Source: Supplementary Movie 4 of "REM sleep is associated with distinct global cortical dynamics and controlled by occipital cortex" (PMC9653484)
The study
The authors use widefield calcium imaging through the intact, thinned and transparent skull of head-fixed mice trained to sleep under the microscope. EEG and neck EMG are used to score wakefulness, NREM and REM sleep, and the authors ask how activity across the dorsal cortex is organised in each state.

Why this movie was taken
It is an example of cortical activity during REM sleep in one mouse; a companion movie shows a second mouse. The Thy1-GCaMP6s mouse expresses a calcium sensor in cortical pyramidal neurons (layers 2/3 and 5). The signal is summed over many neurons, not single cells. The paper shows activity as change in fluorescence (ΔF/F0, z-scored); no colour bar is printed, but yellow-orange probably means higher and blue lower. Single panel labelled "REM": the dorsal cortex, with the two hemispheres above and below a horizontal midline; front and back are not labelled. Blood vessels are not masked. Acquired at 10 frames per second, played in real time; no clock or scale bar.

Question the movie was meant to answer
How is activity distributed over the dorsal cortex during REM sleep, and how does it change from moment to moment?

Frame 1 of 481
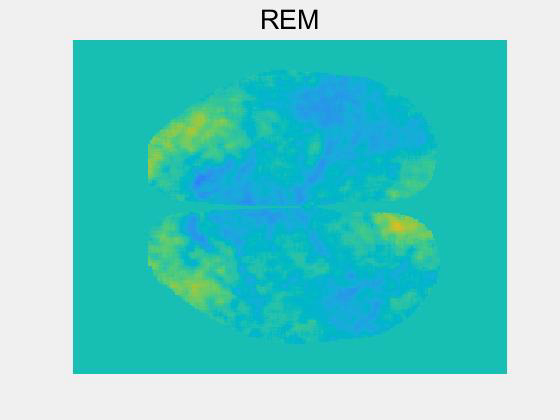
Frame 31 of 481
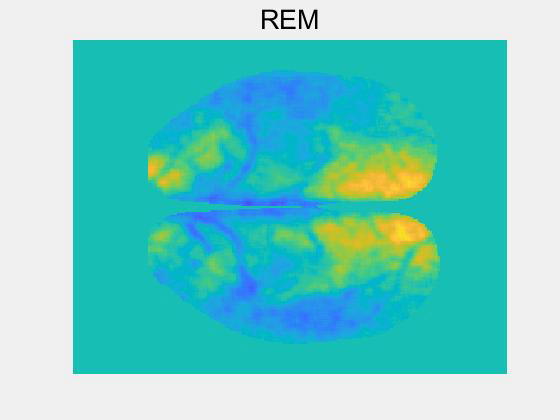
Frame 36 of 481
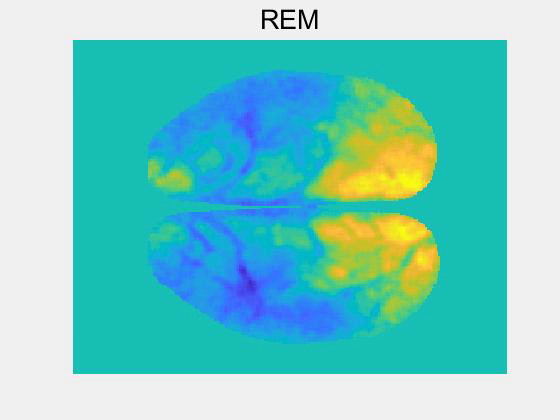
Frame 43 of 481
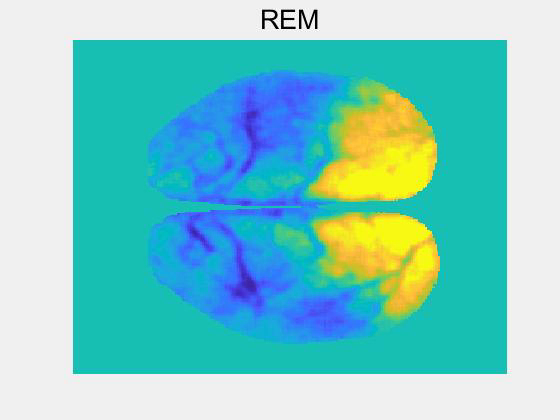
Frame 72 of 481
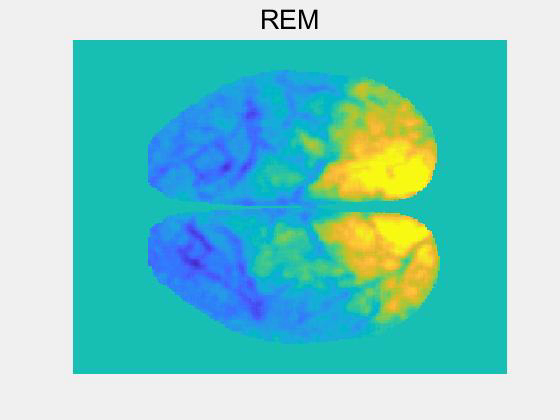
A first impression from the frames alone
Vessel contrast may report a hidden cortex-wide rise, separating broad surges from retrosplenial-only activity. Seen: frontal vessels stand out as darker than adjacent tissue during broad surges that include visual cortex (about frames 36-72, 197-234, 277-302, 326-371, 432-453). They nearly vanish during retrosplenial-only activity (about 97-193), even when the midline bands are near the top of the range (110, 138). The contrast appears between 193 and 202 and between 426 and 432, and weakens between 302 and 306, so it changes in under a second. Inference: subtracting one uniform value at each moment shifts a vessel and its neighbouring tissue together, so it cannot by itself create this contrast. Either tissue fluorescence rose more than vessel pixels did, or vessel pixels lost light. Rapid switching on and off fits the first better than slow dilation. If so, frontal tissue may gain calcium during broad surges while appearing low after average removal, which argues against frontal suppression. REM would then contain two regimes: a widespread rise with posterior dominance, and a truly local retrosplenial event. Per-pixel z-scoring, pixelwise regression or brain motion could also produce vessel contrast. The earlier notes used vessels only as a possible blood confound, not as an internal reference.

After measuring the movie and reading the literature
Flickering vessels betray a subtracted cortex-wide signal
Blood vessels fade in and out in these movies of the sleeping mouse brain, most likely because processing removed a brain-wide swing in brightness; in the one recording shown without that step, frontal cortex brightened, rather than dimmed, in all 8 bursts at the back of the brain.

What cannot be tested comes first: movies 4 and 5 are not available without global-signal removal. Their cause is inferred from movie 1, one recording with one REM-like period whose state I inferred, and blood and calcium cannot be separated in its global signal.

The flicker itself is real. In movie 4, frontal vessels are darker than adjacent tissue in 5 of 5 named broad surges (0.14-0.29) and almost indistinguishable in the long retrosplenial-only stretch (0.01). The second mouse agrees (0.34 and -0.03), although its first 2 s show contrast of 0.23 with little visual activity. Shifted masks and split halves rule out noise; rigid motion is unlikely.

The first reader argued that subtracting one number per frame cannot make vessel contrast, so tissue must outgain vessels. But the paper regressed the global signal from the data, which gives each pixel its own coefficient. Movie 1, whose mean varies freely, lets us apply that step. Before it, vessels in REM are dark throughout (0.150, SD 0.025) with no reliable relation to the global signal (bootstrap r -0.25 to 0.62). After it, contrast follows that signal (r=0.92; 0.88-0.97) and almost disappears when visual activity is low (0.164 to 0.017). Coefficients from REM alone remove the effect. Regression does not make all of it: raw contrast also rises in 8 of 8 surges, by 0.01-0.04, against 0.06-0.22 after regression. The reader's mechanism may supply that minor share. Agreement also weakens when REM transitions are included.

The conclusion about frontal cortex partly survives. In movie 1, raw frontal tissue rises in 8 of 8 surges, twice by only 0.03, yet after regression it appears to fall in 7 of 8. This speaks against surge-by-surge frontal suppression in this recording. It does not speak against lasting suppression: raw frontal signal in REM averages -0.25 against +0.08 before, and exceeds the earlier mean in 7% of frames, consistent with Supplementary Fig. 4.

Why vessels are dark throughout REM is untested. REM hyperaemia is known, but the 405 nm channel shows no matching change.

Figure 4c and Supplementary Fig. 13 show the same blue deepening as visual cortex joins, with no raw counterpart. False opposition after global regression is known from fMRI, and a reviewer raised artefacts here. What is left as new is the vessel readout and the per-surge count. Plotting unregressed frontal and occipital signals in all 15 sessions would settle it.

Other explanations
A. First reader's mechanism: tissue gains more than vessels at each surge. As main cause about 0.12. For: raw contrast rises in 8 of 8 surges in movie 1, and r=0.43 with G in a narrower window. Against: the rise is only 0.01-0.04; within-REM slopes are equal (0.93 vs 0.94); a wider window gives r=-0.32; vessels are as dark when the whole cortex is low (frames 1421, 1501). It probably contributes a minor share.

B. Phasic vessel dilation. About 0.08. Against: lag within +/-0.3 s and rises within about a second. For: the small per-surge raw change could be vascular. A steady vascular shift is a candidate for the REM offset (contrast at matched G 0.156 vs 0.014; REM hyperaemia, PMC7758068), but 405 nm contrast barely differs between REM (-0.003) and non-transition time outside REM (-0.005), though wake is lower (-0.030), so the origin is unproven.

C. Brain motion. About 0.02; derivative templates carry <0.5%. Focus or depth shifts were not tested.

D. Per-pixel z-scoring alone. About 0.03; a fixed scale cannot switch in time.

E. G mostly blood (a question about G, not exclusive of the main account). About 0.25. Against: the 405 mean is nearly flat (SD 0.014 vs 0.213 at 470) and weakly opposite in REM (r=-0.27). The 405 scale and processing are not stated, so this is weak evidence.

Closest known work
Nearest opened: PMC4923135 (passages read): static GSR in human BOLD fMRI forces or inflates negative correlations. Same: removing a common signal makes a rising area look falling. New here: vessels in a sleep calcium movie betray the removed signal, and the sign reversal is counted surge by surge in one recording.
PMC7758068 (passages read): large rises in blood volume and arteriole diameter in mouse REM. Possible source of the steady offset; no GCaMP maps or GSR.
PMC12119086 (passages read): haemodynamic occlusion alters GFP fluorescence unevenly across mouse cortex; abstract and passages read do not address sleep or GSR.
PMC11116703 (search opening only): retrosplenial contribution in widefield imaging under anaesthesia.
No hit in six searches (a check-31 and 34-35 are five outputs, so five searches) used vessel contrast to recover a removed global signal in sleep.

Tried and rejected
Shifted masks, motion-derivative templates, lags, split-half maps, repeated-frame check. Subtraction instead of regression: leaves raw contrast unchanged, so cannot make the large flicker. Coefficients from REM only: flicker gone. Masks defined without REM frames: same result. 405 contrast: no matching REM darkening. Two distinct regimes: 6 frames, too few. 'Perfectly steady raw contrast': rejected by a check, which found small rises in 8 of 8 surges. The 405 alignment is approximate (map r=0.39). Movie 1 was decoded every 4th frame (1.6 s), so its timing is coarse. Methods were first opened before the movie-1 tests, so those tests were not blind to them.

